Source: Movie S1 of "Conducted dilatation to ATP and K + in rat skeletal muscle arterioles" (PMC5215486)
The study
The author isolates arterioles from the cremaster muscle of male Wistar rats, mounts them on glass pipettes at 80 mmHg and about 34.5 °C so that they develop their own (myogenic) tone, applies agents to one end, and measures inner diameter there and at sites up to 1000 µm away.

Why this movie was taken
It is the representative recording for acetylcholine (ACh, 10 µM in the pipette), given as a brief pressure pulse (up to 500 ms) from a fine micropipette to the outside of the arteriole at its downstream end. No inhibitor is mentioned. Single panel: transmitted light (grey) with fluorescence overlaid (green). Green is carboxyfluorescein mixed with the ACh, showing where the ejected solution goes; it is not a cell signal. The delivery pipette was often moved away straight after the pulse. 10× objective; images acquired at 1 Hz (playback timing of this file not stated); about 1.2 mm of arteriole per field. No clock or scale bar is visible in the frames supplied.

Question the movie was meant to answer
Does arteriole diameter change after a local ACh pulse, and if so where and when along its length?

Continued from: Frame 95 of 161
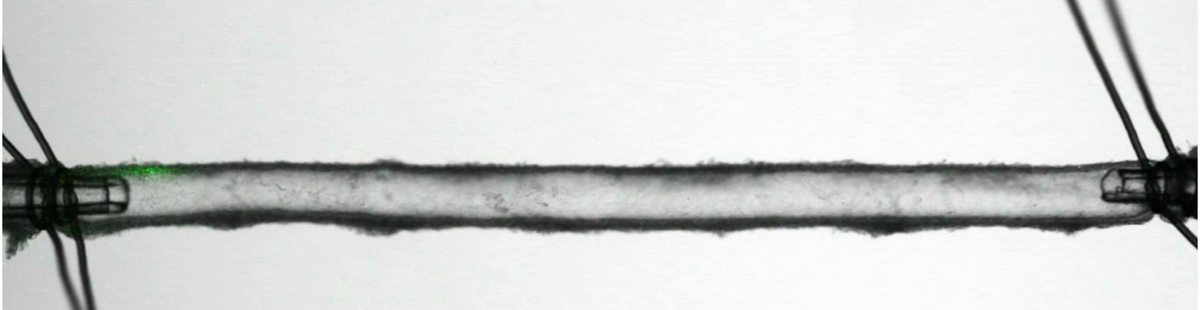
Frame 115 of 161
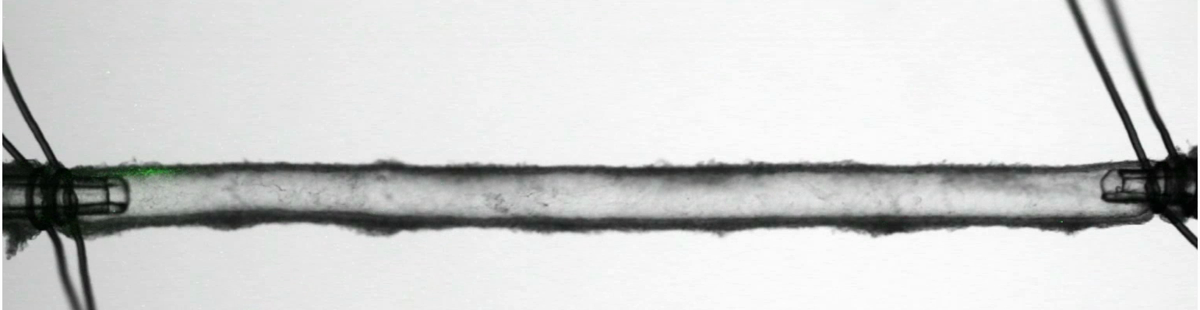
The arteriole's smooth muscle completes most of its recovery, now about 76 frames after the pulse and roughly 40 after the pipette left. The outer diameter creeps down from about 1.5 to 0.9 µm above rest, and the exposed end, midsection and far end stay within about half a micrometre of one another. The steps per frame are far below what the eye can follow, but they all run in the same direction at every site, so this is returning tone rather than jitter.

The carboxyfluorescein strip in the downstream wall loses nearly half of its remaining added dye and stays in place. About a fifth of both the dye and the dilation present at withdrawal is left, so the last relaxation may still be driven by a trace of ACh leaving the tissue. The muscle does not overshoot into constriction below its resting diameter, and no vasomotion appears, so calcium entry and myosin phosphorylation are settling smoothly.

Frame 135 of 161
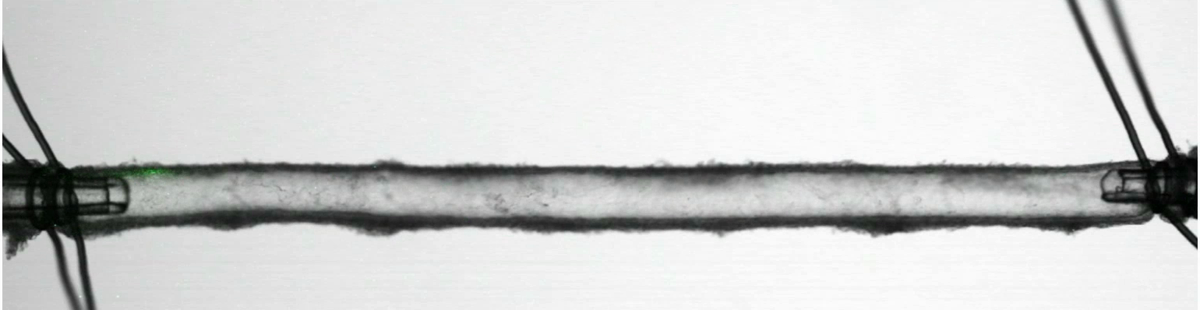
The arteriole is almost back at its resting diameter, about 96 frames after the pulse and 60 after the pipette left. The outer diameter drifts down by only about 0.3 µm over these 20 frames, to about 0.6 µm above rest, with no vasomotion and no delayed constriction. Calcium entry and myosin phosphorylation are therefore probably close to their steady balance against the 80 mmHg. Recovery to the starting width shows that the relaxation did not damage or reset the muscle's tone.

The carboxyfluorescein strip in the downstream wall also loses about half of the little added dye that was left and stays in place. It is becoming hard to tell from the signal that was there before the pulse. Dye loss and narrowing have slowed together, which is compatible with a last slow release from connective tissue, although the remaining difference in diameter is too small to tie to ACh.

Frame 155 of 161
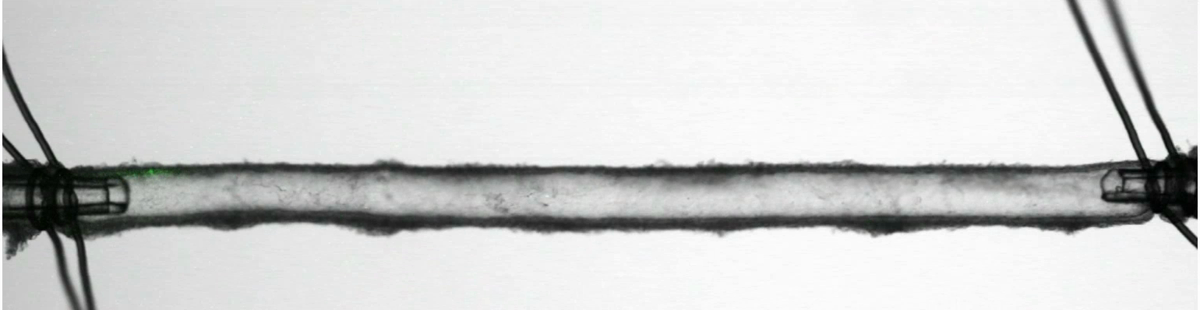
The arteriole has essentially regained its resting tone, about 116 frames after the pulse. Its outer diameter changes by only about 0.2 µm over these 20 frames and now lies within about 0.8 µm of the pre-pulse value everywhere, with midsection sites within about 0.4 µm. There is no vasomotion, so smooth muscle calcium and myosin phosphorylation are probably steady. The remaining excess, largest at the two ends, is too small to tell from slow drift.

Carboxyfluorescein stays as a faint strip in the downstream wall, with less than a tenth of the added dye left, so most of what remains was there before delivery. ACh is now unlikely to be changing quickly there, although dye does not measure ACh. The complete cycle of relaxation and recovery at sites that visible dye never reached supports a conducted response. The muscle there had tone to lose and has been able to restore it without help from the exposed end.

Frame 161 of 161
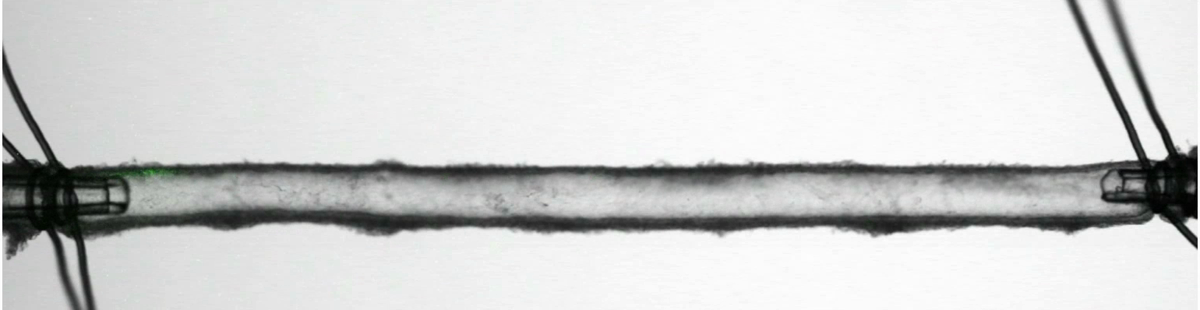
The arteriole ends the recording at its resting diameter, within about 0.6 µm of where it began at every site and without vasomotion. Smooth muscle calcium and myosin phosphorylation are probably steady again against the 80 mmHg. The carboxyfluorescein strip in the downstream wall has nearly returned to its level before the pulse, and dye never spread far upstream.

Delivery was therefore local, whereas relaxation reached the far cannula within a few frames and then reversed along the whole vessel. Its speed and distance favour hyperpolarisation through coupled cells over diffusing ACh or nitric oxide. Its order, starting beside the pipette, and its full reversal argue against a pressure change, and its start before the jet argues against a mechanical trigger. What the movie does not show is the pathway: voltage, endothelial calcium and nitric oxide are not measured, and there is no vehicle pulse. Blocking muscarinic receptors, calcium-activated potassium channels or gap junctions would test the mechanism, and the maximum passive diameter would show how much tone was lost.

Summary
This cremaster arteriole starts with steady pressure-induced tone at 80 mmHg. ACh leaks onto its downstream wall from about frame 33, the main pulse follows at frame 39, and the pipette is gone by frame 73. The smooth muscle begins to relax beside the pipette at frame 38, and the dilation sweeps upstream to reach the far cannula by frames 41-43. It peaks at frames 45-47, with the outer diameter up about 10 µm near the pipette and 6-7 µm some 650-900 µm away; the lumen gains roughly 10 µm on a resting 35-40 µm. Tone returns quickly until about frame 57, then stalls at a partial dilation while the pipette stays parked. After withdrawal at frame 72 the vessel narrows smoothly and ends within about 0.6 µm of its starting width. Visible dye never goes more than about 60 µm upstream of the tip.

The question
Yes: the arteriole dilates to local ACh, and the dilation spreads along about 900 µm of vessel and reverses. Half of the widening is reached about 2.5-3 frames later at 900 µm than at 100 µm, and about two thirds of the local response survives there. If frames are one second apart, that front moves at about 0.3 mm per second, far too fast for ACh or nitric oxide to diffuse. Starting beside the pipette and reversing fully, it does not look like a pressure change. It fits hyperpolarisation conducted through coupled cells, as proposed for other cremaster arterioles (PMC12162255), but voltage, pathway and a vehicle pulse are not shown. The same paper's luminal potassium movie shows a comparable reversible widening beyond its dye.

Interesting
First, dilation begins one frame before the main jet. Leaked ACh probably triggered it, so the endothelium may need very little, and the jet's push was not the trigger. Confidence is high for the order, moderate for the cause; dilute ACh and a dye-only pipette would test it.

Second, the partial plateau lasts while the pipette is parked, with a slight second widening that is clearest upstream, and it ends after withdrawal. From then on, dilation and wall dye fall almost in parallel. ACh draining from connective tissue may set the pace of recovery, but two slow decays can coincide. Confidence is moderate; prompt withdrawal of the pipette or cholinesterase inhibition would tell.

Third, the wall slides lengthwise, by up to about 6 µm toward the upstream cannula as the downstream end relaxes first, then drifts back. Muscle that is still contracted probably pulls on the slack segment. This also helps explain why surface markings shift during dilation. Confidence is high for the movement, moderate for its cause; stimulating the other end should reverse its direction.

